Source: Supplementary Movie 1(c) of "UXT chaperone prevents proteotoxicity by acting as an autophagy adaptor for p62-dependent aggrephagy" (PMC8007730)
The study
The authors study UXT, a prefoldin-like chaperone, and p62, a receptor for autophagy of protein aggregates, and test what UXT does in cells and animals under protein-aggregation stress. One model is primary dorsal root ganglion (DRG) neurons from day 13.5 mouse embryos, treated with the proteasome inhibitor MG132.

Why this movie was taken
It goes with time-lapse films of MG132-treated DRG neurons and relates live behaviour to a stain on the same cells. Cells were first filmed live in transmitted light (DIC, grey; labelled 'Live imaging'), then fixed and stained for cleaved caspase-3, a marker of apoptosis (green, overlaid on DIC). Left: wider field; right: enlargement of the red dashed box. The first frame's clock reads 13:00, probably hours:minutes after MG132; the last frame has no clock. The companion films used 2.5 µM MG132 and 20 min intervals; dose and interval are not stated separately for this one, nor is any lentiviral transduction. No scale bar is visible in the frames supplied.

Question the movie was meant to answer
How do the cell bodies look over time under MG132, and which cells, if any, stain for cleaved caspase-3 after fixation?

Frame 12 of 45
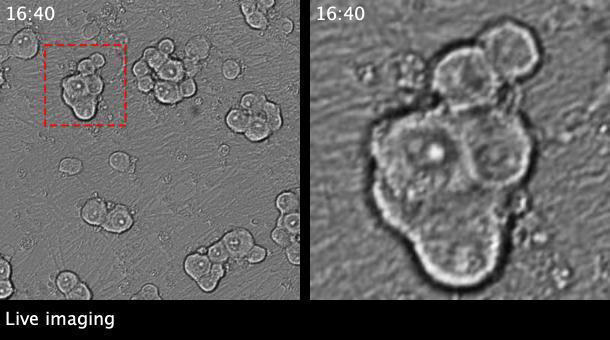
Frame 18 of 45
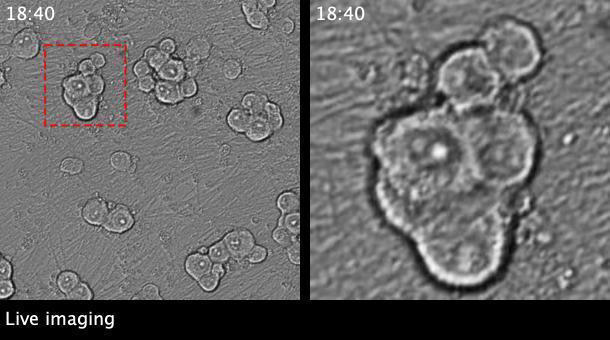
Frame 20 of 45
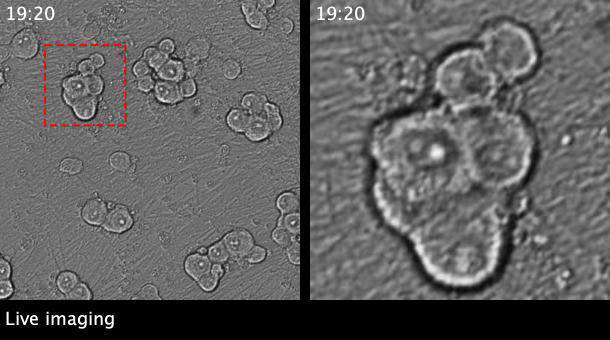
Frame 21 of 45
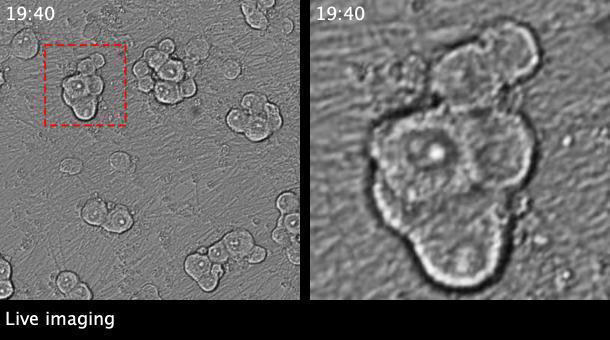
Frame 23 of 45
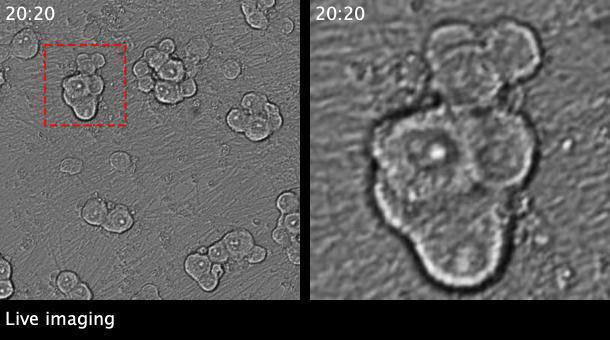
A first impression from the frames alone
Dying neurons follow a shared two-switch course: abrupt contraction, a pause of about four hours, then abrupt rim loss. Seen: the first neuron contracts within one interval (15:40 to 16:00), stays compact to 19:20, and loses its rim by 19:40. The second is compact by 17:00 and disrupts from 21:20. The third contracts from 18:20 and breaks up by 22:20. Their start times are spread over more than two hours, yet the compact stage lasts roughly four hours in each. Known: in many cell lines, shrinkage and blebbing follow strong caspase-3 activation within minutes to a few hours. Inference: a timed step may separate contraction from membrane failure, such as slow caspase activation limited by XIAP (which neurons express), ATP exhaustion, or a contraction that does not need caspase. Three cells cannot show that the duration is regulated.

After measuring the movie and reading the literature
Dying neurons shrink, wait, then burst
Nerve cells poisoned with a proteasome blocker shrink within about 20 to 40 minutes, stay compact for roughly one to five hours, and only then bleb and come apart; the wait is not a fixed four hours, and much of this course is already described in the paper.

What cannot be settled comes first. Whether contraction is independent of caspase-3, and what sets the pause, needs a live caspase reporter, inhibitors or a known delay before fixation; none is available here. The first reader's four-hour pause was testable and came out against it.

Embryonic sensory neurons with a blocked proteasome do pull in suddenly, hold still, then bleb and lose their rim. All three named cells show two bursts of change with quiet between, while seven control regions stay flat, and an untargeted scan finds the same sites. The third cell's contraction is weak. The steps fall at 16:00 and 19:40, 16:40 and 21:20, and 18:20 and 22:00, giving pauses of 220, 280 and 220 minutes, each within about 20.

The companion films show the same order in about ten neurons, but none waits four hours. Five cells with both steps above threshold give 80 to 120 minutes; five read by eye give about 120 to 180. At least two more cells in the UXT film shrink gradually instead. All three pauses in the main film are longer (p = 0.012), but these are three cells in one field whose dose and transduction are unstated, so a culture difference is possible and unproven.

The stain adds a small lead. Three of three two-step cells overlap cleaved caspase-3. Two of two cells that contracted just before filming ended are much weaker, though not at zero. Contraction could precede strong cleavage, or these cells could have been fixed too soon for stain to build up. Ghost-like cells that died before filming also lack body-wide stain, so weak stain is not specific to an early stage.

Most of this is in the paper. It says the cells shrink first, then bleb and burst within about 2.5 hours, and that blebbing cells stain for cleaved caspase-3. Its bleb arrowheads appear at or just before contraction in at least five cells, so that 2.5 hours probably describes the same interval. Fig. 2 plots survival only. Beyond the paper, shrinkage ahead of caspase activation is known in HeLa and B cells, and an abrupt nuclear shrinkage in cortical neurons.

What remains is modest: a longer pause in one field, and two weakly stained contracted cells. A broader survey with a live reporter every minute or two, with and without a pan-caspase inhibitor, would decide whether the two steps are separable.

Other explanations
1. A regulated pause near four hours (under 5%). For: 220, 280, 220 min in (c). Against: 0 of 10 cells in (a) and (b).
2. Pause length differs by culture or condition (about 40%). For: all 3 in (c) exceed all 10 elsewhere. Against: one field, three cells, dose and transduction unstated, and (c) shows only 13:00-22:20. Late death alone does not explain it: cells in (b) contracting at frames 53 and 65 paused about 80-120 min.
3. Imaging or display artefact (under 3%). Against: flat controls; held frames occur only after frame 29.
4. Contraction already follows caspase-3 activation and the stain lags or is weak (about 45%). For: the two contracted cells may have been fixed minutes after contracting, are not fully at zero, and the fixation delay is unknown. Against: both are far below the three two-step cells.
5. Slow relief of XIAP inhibition: no test possible in these movies.

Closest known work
PMC8007730 (source; passages read): nearest. Same cells, order, caspase-3 stain and probably a ~2.5 h interval. Left as new: longer pauses in (c) and weak stain in 2 contracted-only cells.
PMC3901126 (passages read): early apoptotic shrinkage is caspase-independent and precedes caspase activation, then caspase-dependent late shrinkage; HeLa and B cells, other triggers.
PMC9359995 (passages read): cortical neurons; chromatin compaction precedes caspase-3 and a nuclear shrinkage within 30 min; nuclear measure, other triggers.
PMC7556867 (passages read): ATP is typically depleted within 2 h of caspase-3 activation in single human cells.
PMC10329692 and PMC4207485: seen only as search openings, not opened.

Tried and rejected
Shared four-hour duration: 0 of 10 cells in (a) and (b). Artefact: flat controls. Late death as sole cause of long pauses: late cells in (b) pause about 80-120 min. UXT effect on the pause: too few cells, ranges overlap. The box test missed the second step of two cells in (a), and a noisy box (b3, median 0.064) supports one of the five measured pauses. Ghost-like cells in cluster two carry only small spots, not body-wide stain. Enlarged-panel green value for the outer cell discarded, since the box overlapped cell 1. My first version said the contraction-to-bleb interval was absent from print; the arrowhead timing makes that unsafe, so it was withdrawn. Searches cover titles and abstracts only.

